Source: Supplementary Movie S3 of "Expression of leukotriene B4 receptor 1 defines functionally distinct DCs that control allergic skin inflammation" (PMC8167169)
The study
The authors sort mouse dendritic cells (DCs) by how much BLT1 they carry on their surface (BLT1-hi or BLT1-lo) and compare the two groups, including how they move in gradients of chemoattractants.

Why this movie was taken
It is one of a pair (S3 and S4) testing the two groups with CCL21, a chemokine expressed in lymph nodes. From the order in the text and figure this is probably the BLT1-hi group, but no label confirms it. The DCs are probably derived from bone marrow of C57BL/6J mice. Cells were placed in the bottom chamber of a TaxiScan optical device and CCL21 (250 ng/ml) was added to the head chamber to make a gradient. Single panel, phase-contrast according to the methods, no fluorescent marker. The paper does not name the fixed rectangles and dark arcs. One image per minute for 30 min; no clock or scale bar is seen.

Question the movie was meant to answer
Do these DCs move in a CCL21 gradient, and if so in which direction, how fast and how straight?

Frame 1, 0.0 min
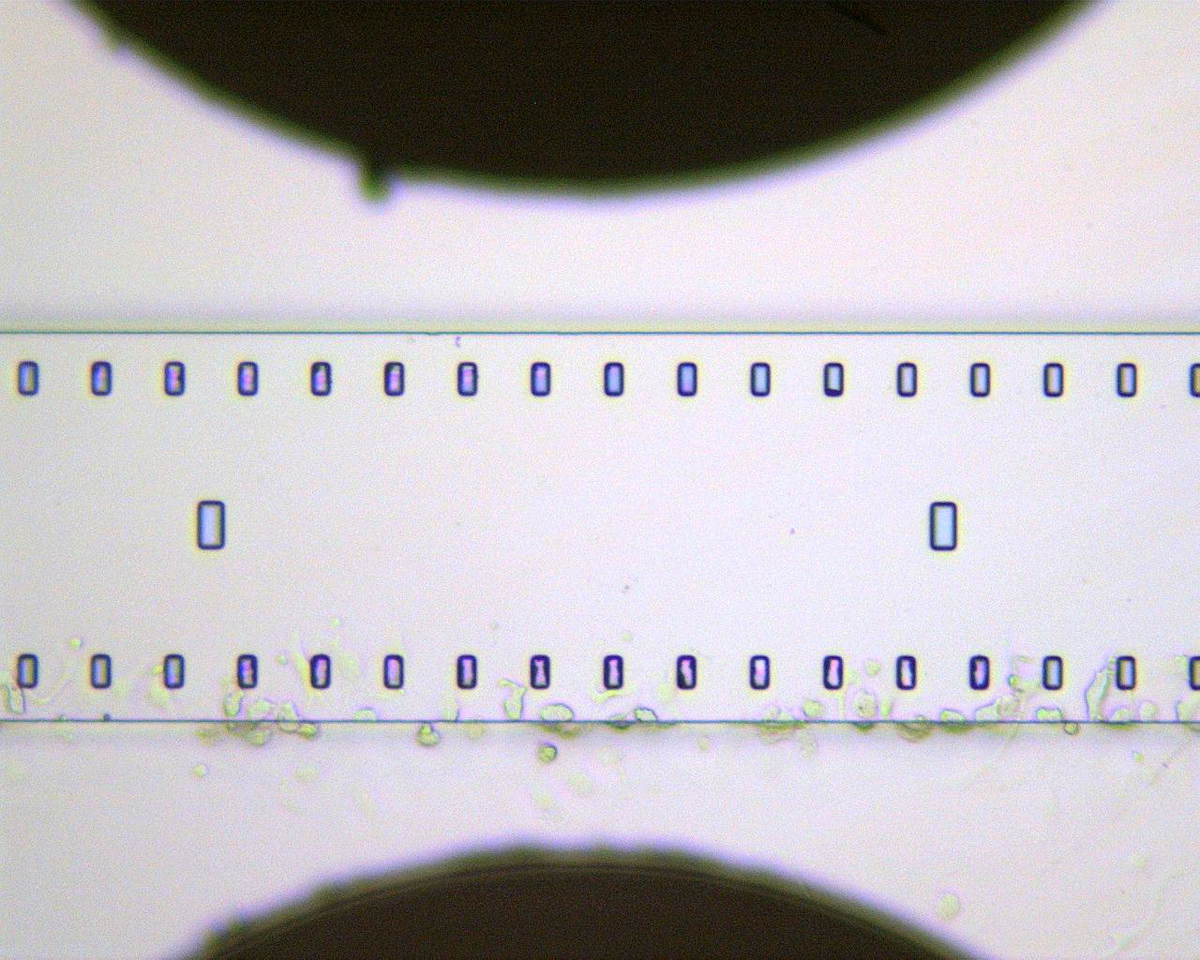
These are probably bone marrow-derived mouse dendritic cells, lined up at the edge of a narrow channel across which CCL21 should be spreading from the opposite side. In other work, DCs sense CCL21 through CCR7, a Gi-coupled receptor that mature DCs carry in larger amounts. A difference in receptor occupancy across the cell biases Rac- and Cdc42-driven actin growth toward the source, while myosin II contracts and pulls up the rear. In the body, this guides DCs into lymphatics and lymph nodes, where they meet T cells. BLT1 binds leukotriene B4, not CCL21, so the movie asks whether DCs sorted by BLT1 level (probably BLT1-hi here) also answer a lymph-node cue.

At this moment nearly all the cells sit along the loading-side edge and among the nearest row of fixed rectangles, probably spacers, and the middle of the channel is almost empty. The population is mixed: some cells are compact and rounded, while others are elongated or send thin, pale extensions between the rectangles, so part of it is already spread or polarized. A few have entered the channel, but one frame cannot separate chemotaxis from random crawling or placement during loading. The gradient itself is invisible, so direction, speed and straightness must come from later positions.

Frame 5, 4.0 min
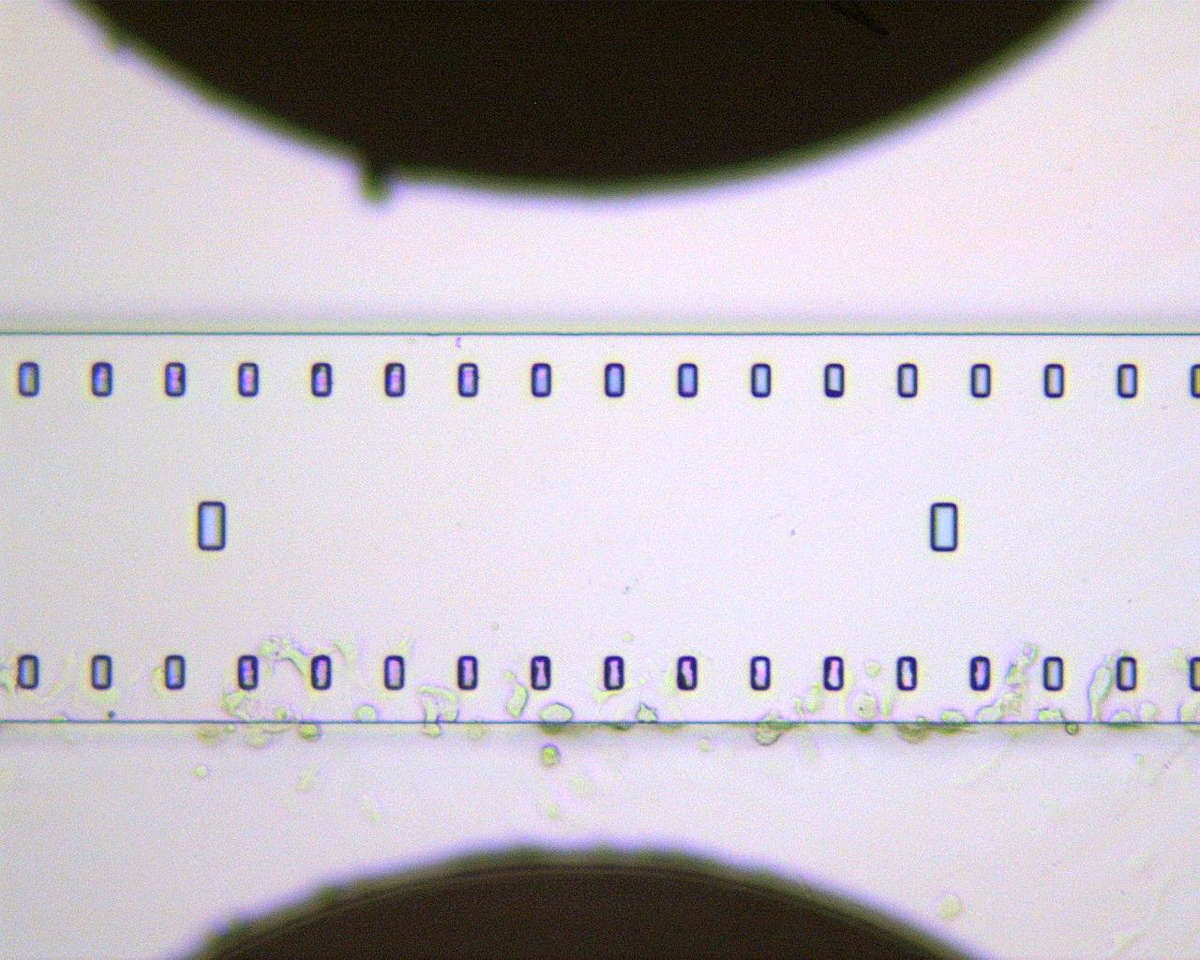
A few dendritic cells have begun to migrate into the channel toward the CCL21 side, while most stay put. Two cells side by side at the loading edge become one ruffled, irregular mass by 1 min, pass between two spacers by 2 min, then spread a broad, lobed front just beyond the row. A rounded neighbour sits outside the edge until about 2 min, then pushes in and by 4 min has a wide front with a narrower rear still at the edge. Near the other end of the row, a ruffled cell already among the spacers edges its front just past them without leaving.

Broad fronts with narrower rears fit Rac-driven actin protrusion ahead and probably actomyosin contraction behind; entering the shallow gap probably also requires the cell to flatten. Many others, including the oval cell at the edge, barely move, perhaps because they carry less CCR7 or adhere more tightly. These first moves point up the presumed gradient, but cells starting at one edge can enter only that way, so chemotaxis is not yet shown.

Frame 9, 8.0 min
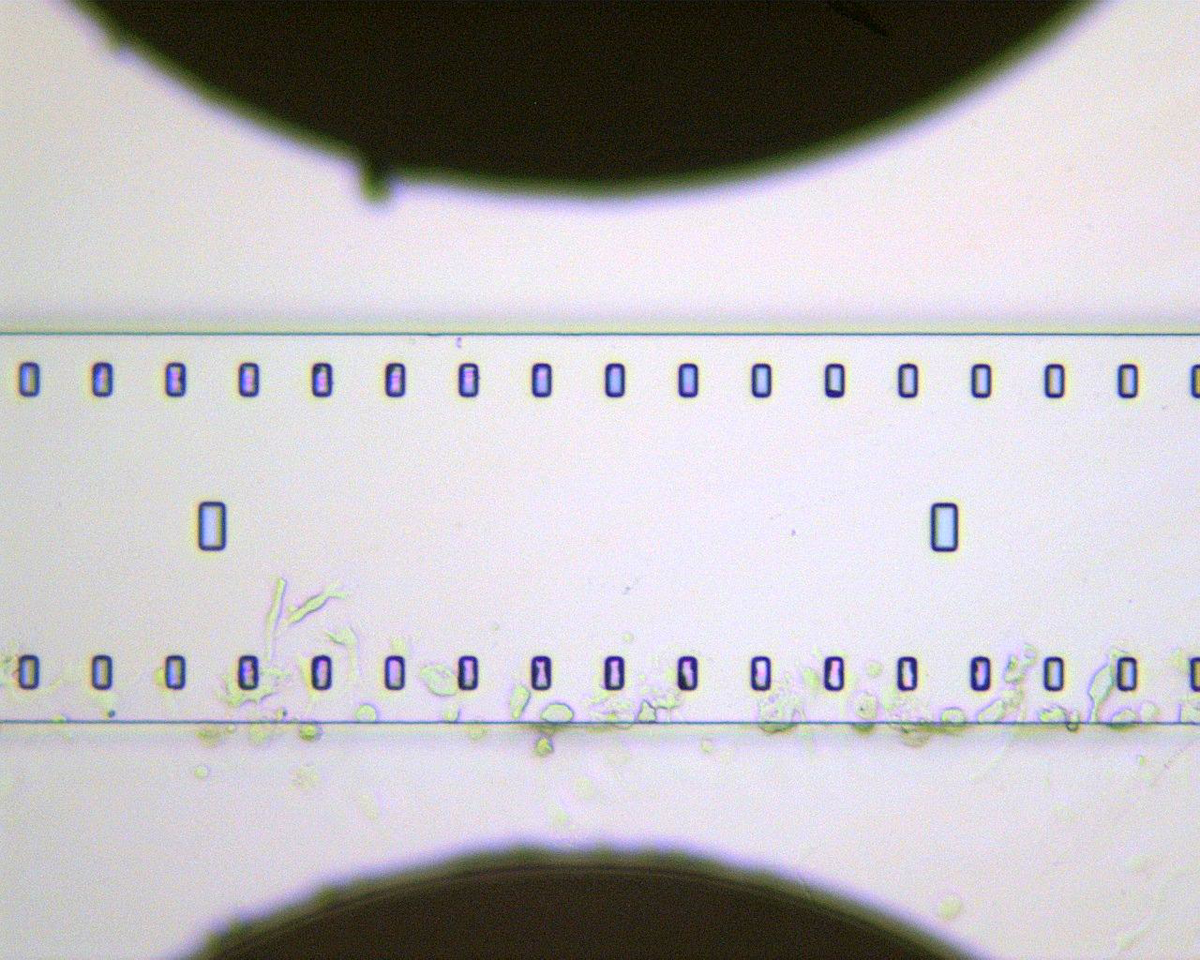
The leading dendritic cells have changed from broad spreading to elongated, polarized migration toward the CCL21 side. The lobed mass beyond the first spacers narrows from about 6 min into two slender bodies meeting in a V, and by 8 min their tips have gained about one-sixth of the channel width, mostly after 5 min. They are probably the two cells that left the edge together, although one cell with competing fronts could look similar. One arm points almost straight across and the other slants sideways, so heading is still variable.

The cell with a wide front and a rear at the edge pulls that rear in by about 6 min, then draws in its front and becomes compact between the spacers by 8 min. Myosin II contraction probably frees the rear, but here protrusion did not keep pace. New ruffled cells appear at the edge from 7 min, while the oval cell stays put. Chemotaxis remains plausible, but spreading away from a crowded edge could look similar.

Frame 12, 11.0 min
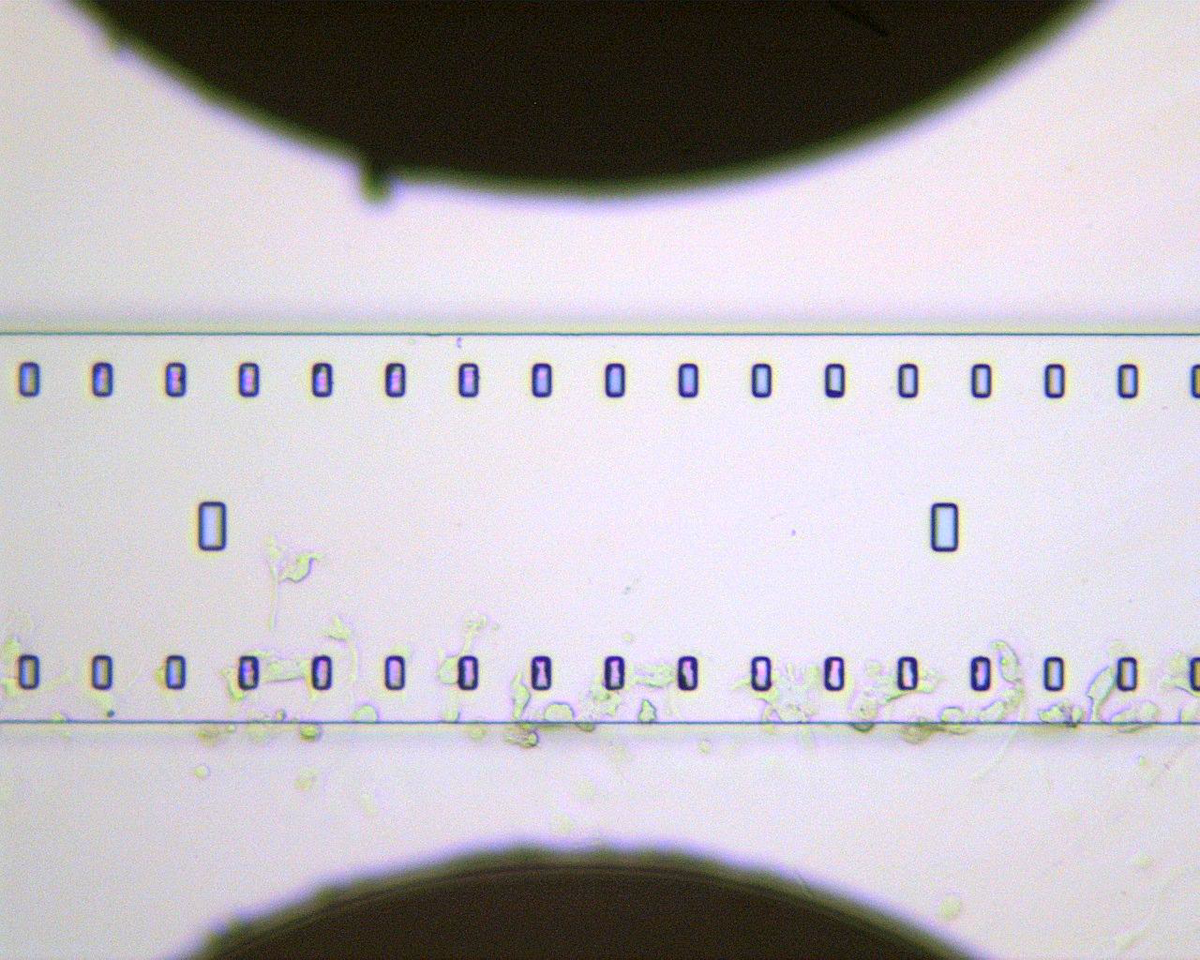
The leading dendritic cells keep moving toward the CCL21 side, and one appears to correct its heading. The V now looks like two cells, since each arm behaves independently. The straight one gains roughly a tenth of the channel width, its body gathered at the front and a long, thin tail behind, as if the rear adhesions release late. The slanted one stretches further sideways at 9 min, collapses into a compact body by 10 min, then advances alongside its neighbour by 11 min. Withdrawing an off-axis front and restarting fits gradient steering, probably through CCR7-biased Rac activity, but random front turnover or contact between the two cells could also do this.

By 11 min, a cell that was compact among the spacers sends a ruffled front into the channel, so its earlier stall was probably a pause. Elsewhere, cells spread sideways or put out several thin protrusions with little net advance, showing active actin without one dominant front. The oval cell still stays put.

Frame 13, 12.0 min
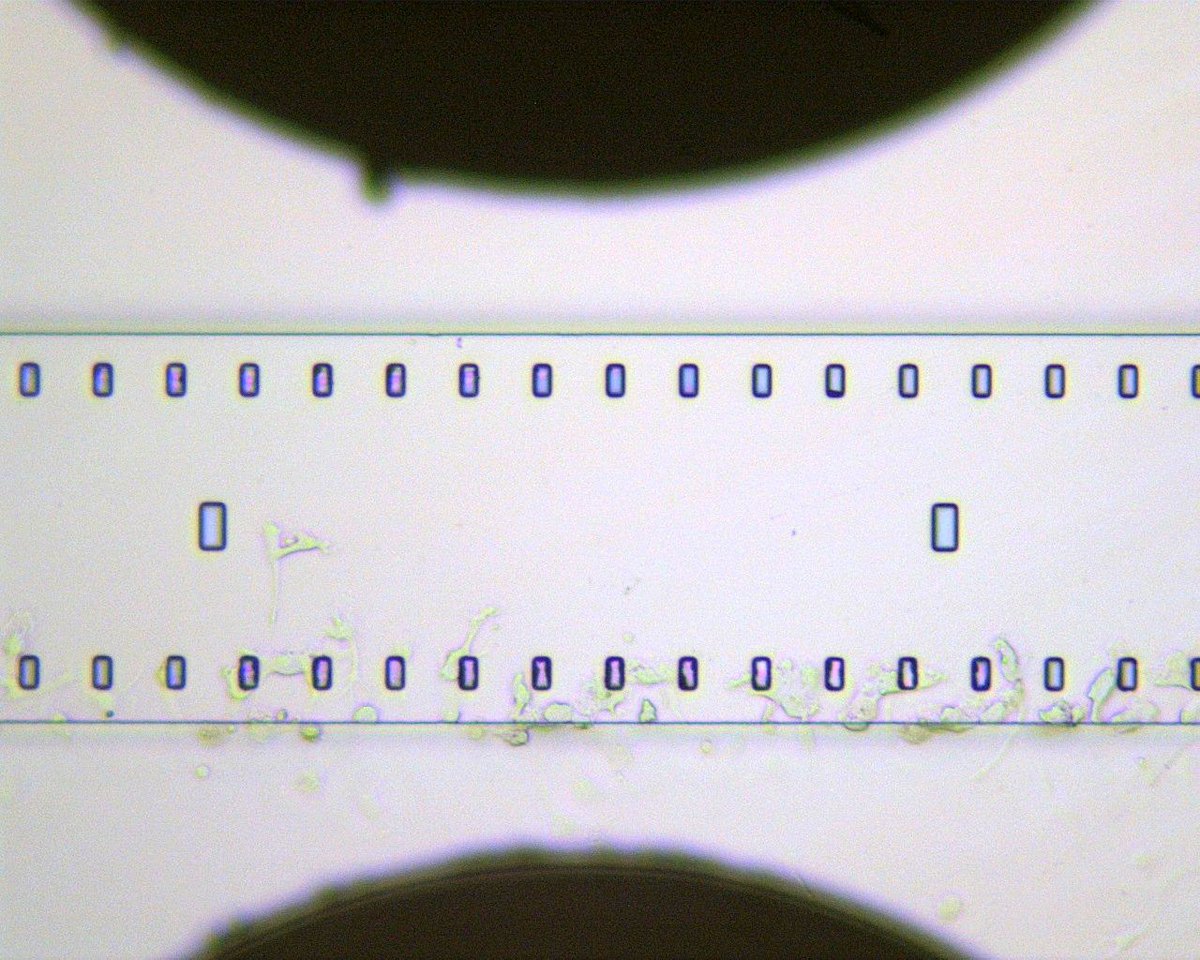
The leading dendritic cells keep advancing toward the CCL21 side, but their fronts are still not steadily aimed at it. The straight cell's tip gains about one-twentieth of the channel width in this minute while the end of its thin tail moves much less, so the cell lengthens. This supports the idea that actin-driven protrusion outpaces release of the rear adhesions. Its neighbour also moves forward, but changes from compact to a flattened wedge with a point directed sideways. That weakens my reading of a lasting heading correction: the cell gains ground while its front keeps re-forming off-axis. The two cells appear to touch, so contact may be shaping this too.

Behind them, the cell with the ruffled front draws it out into a slender, slanted process while its body stays beside the spacer, probably still anchored. Cells along the edge, including the oval one, mostly reshape without advancing, so the response remains confined to a minority.

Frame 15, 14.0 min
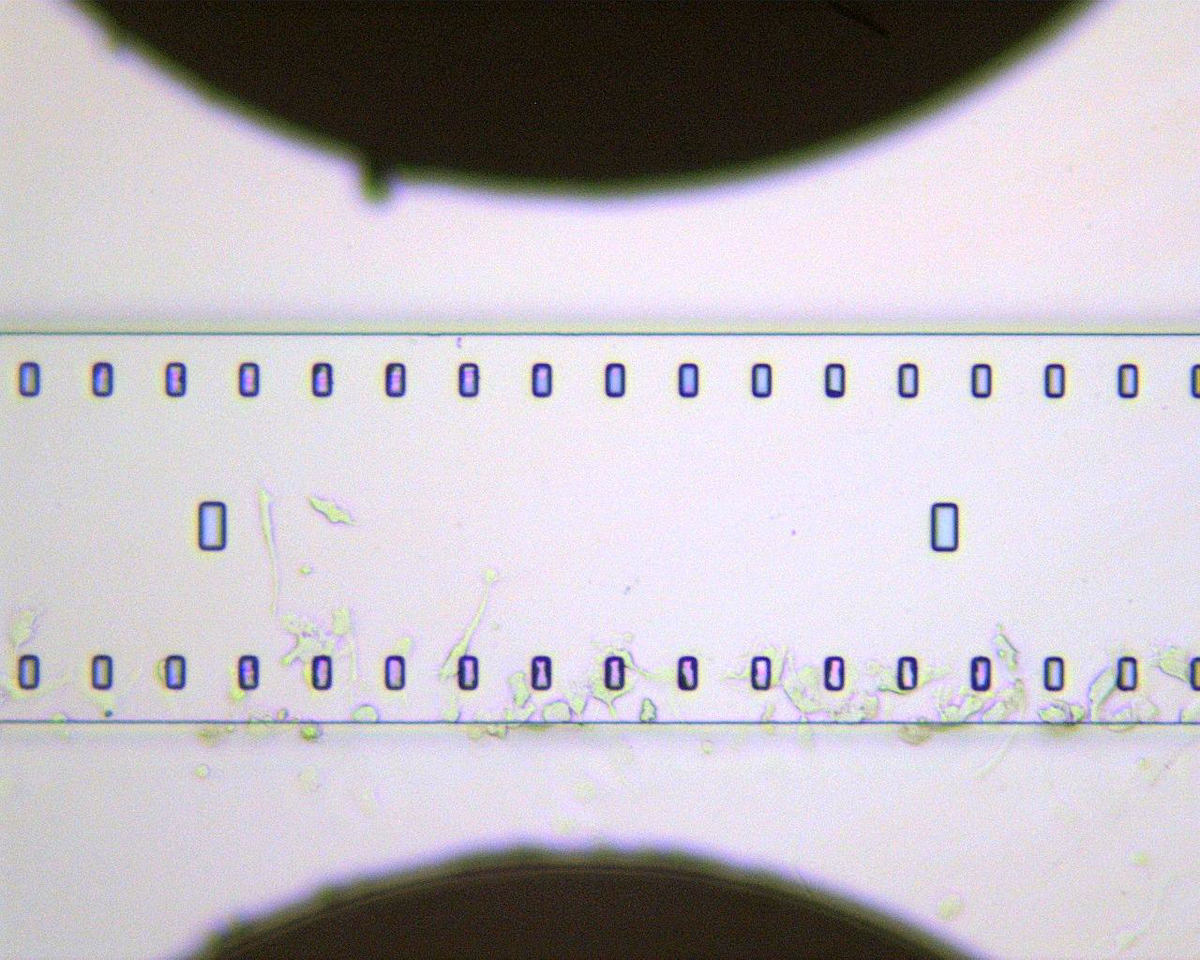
The leading dendritic cells keep migrating toward the CCL21 side, and protrusion still outruns rear release. The straight cell's tip advances at a steady rate, about one-tenth of the channel width over two minutes, while its tail end follows only about a third as far. The cell is therefore drawn into a long, thin rod, probably because rear adhesions hold against myosin II contraction.

Its neighbour has separated by 13 min and becomes a short spindle by 14 min, gaining similar ground forward but drifting sideways by nearly as much. Because it advances without visible contact, contact is not needed to sustain its movement, though its path remains oblique.

Behind them, the cell by the spacer extends its process by a similar distance, ending in a small knob, but its rear stays anchored. Another cell, lying sideways between spacers at 12 min, pushes out a lobed, ruffled front by 14 min. More cells are thus entering, which fits chemotaxis, but crowding could also push them out; the oval cell has not moved.

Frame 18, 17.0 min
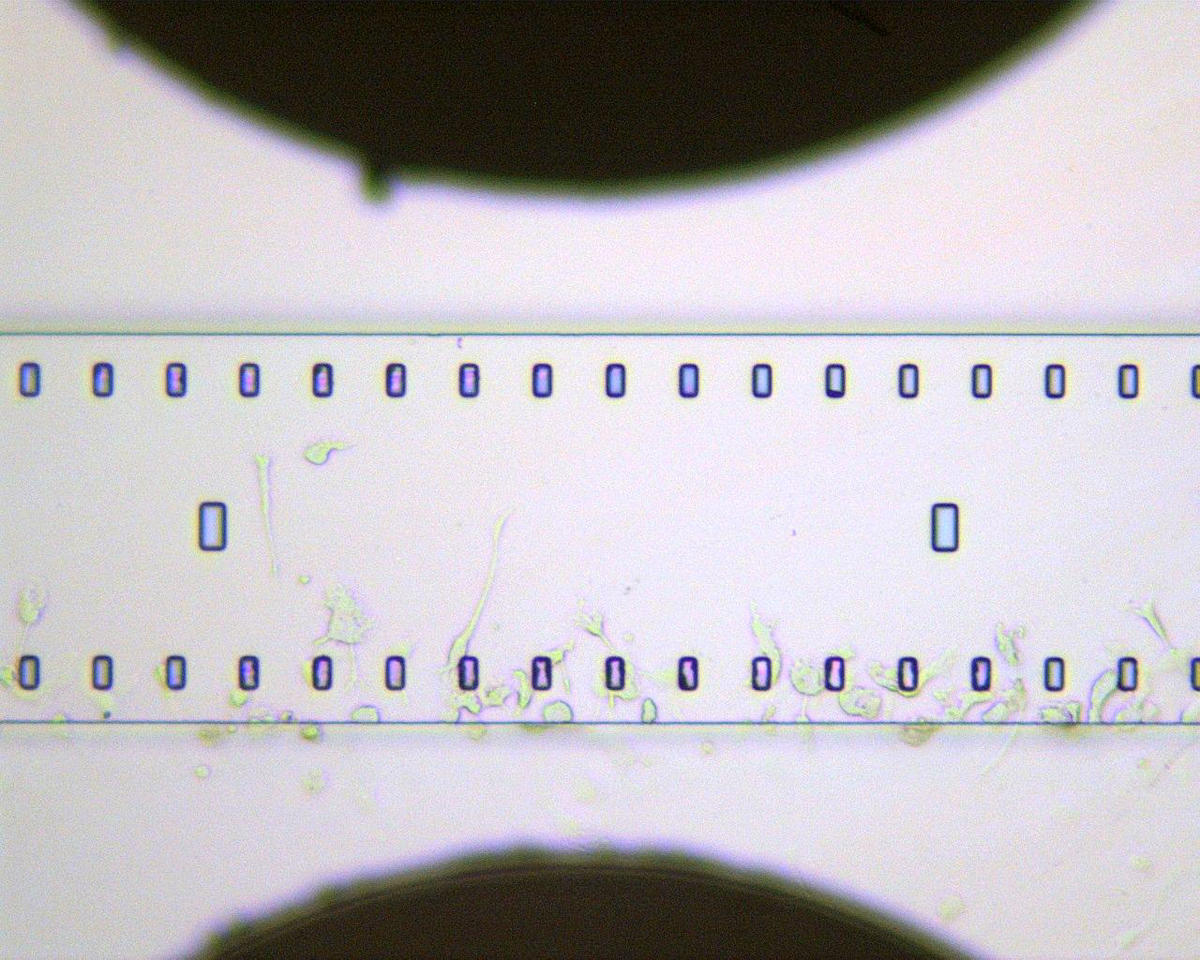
The leading dendritic cells keep moving toward the CCL21 side, and in the straight cell rear release now matches protrusion. Its tail barely moves until 15 min, then keeps pace with or exceeds the slowing tip, so the rod stops lengthening. Probably myosin II tension has finally freed the rear adhesions. Its neighbour overtakes it at a steady twentieth of the channel width per minute with little net sideways drift, so the oblique path I described did not last. Its body still reorients, with a thin process now pointing sideways, either a trailing tail or a competing front.

The anchored cell extends its process by about one-sixth of the channel width, losing the terminal knob while its rear holds at the spacer. Elsewhere, several cells push splayed or pointed fronts past the spacers, while the oval cell stays put.

Sustained forward travel in open space makes crowding a weaker explanation for the leaders, but persistent random migration remains possible without a no-gradient control.

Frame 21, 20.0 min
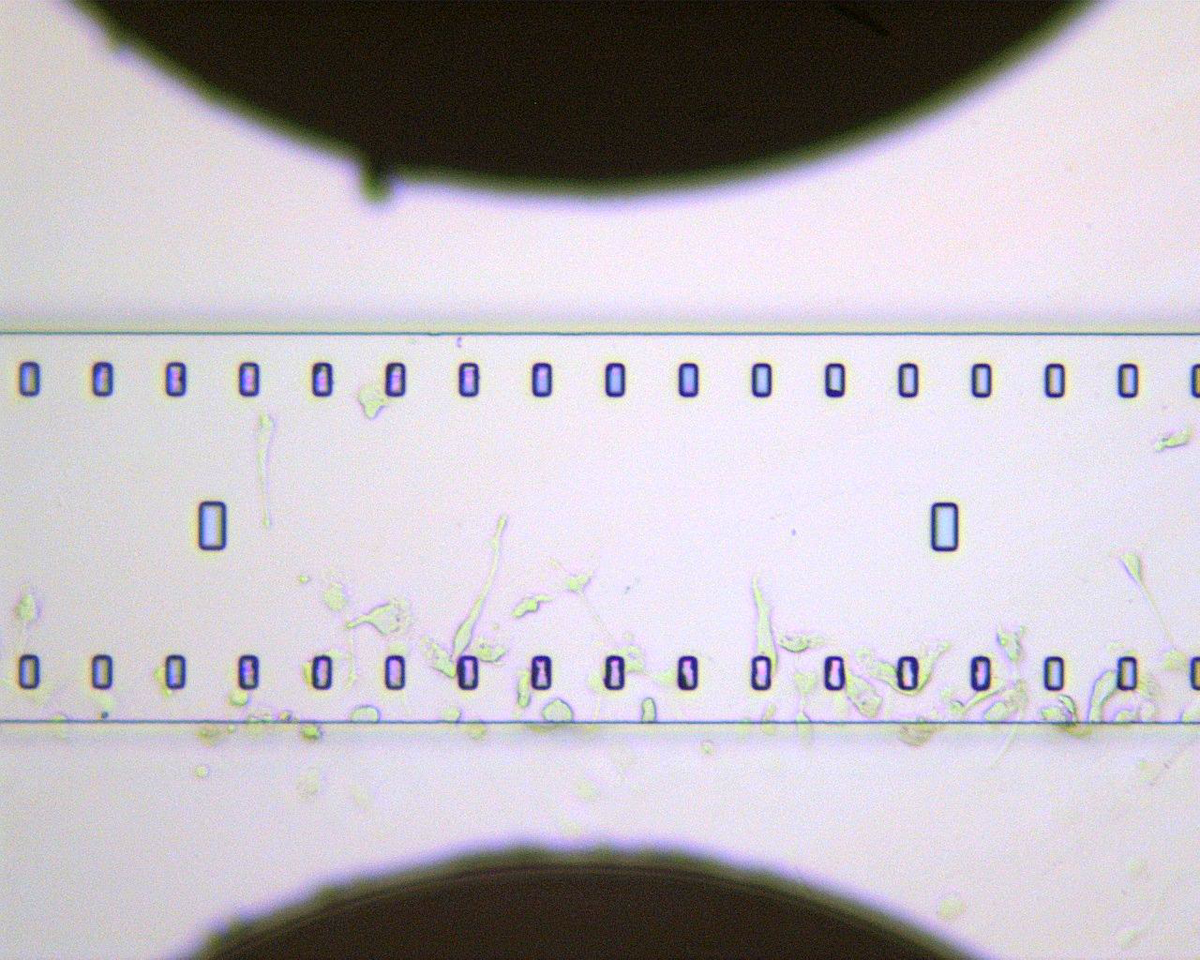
More dendritic cells now make sustained headway toward the CCL21 side. The straight leader's tip gains about one-tenth of the channel width and its tail slightly more, so protrusion and rear release remain matched. Its neighbour reaches the far spacers by 20 min but drifts sideways as far as it advances, so the straighter course in my last note was temporary. Another elongated cell has entered from beyond the field and also moves forward, though its origin is unknown.

Protrusion alone does not ensure travel. The anchored cell's process gains ground until 18–19 min, then retracts to its 17-min reach, probably because the front's adhesions fail while the rear still holds. A small cell leaves the near spacers and advances about one-eighth of the width, while others trail long, thin tails. The lobed mass resolves into two bodies, probably two overlapping cells.

More forward runs support chemotaxis, but cells vary in straightness, and the oval cell still stays put.

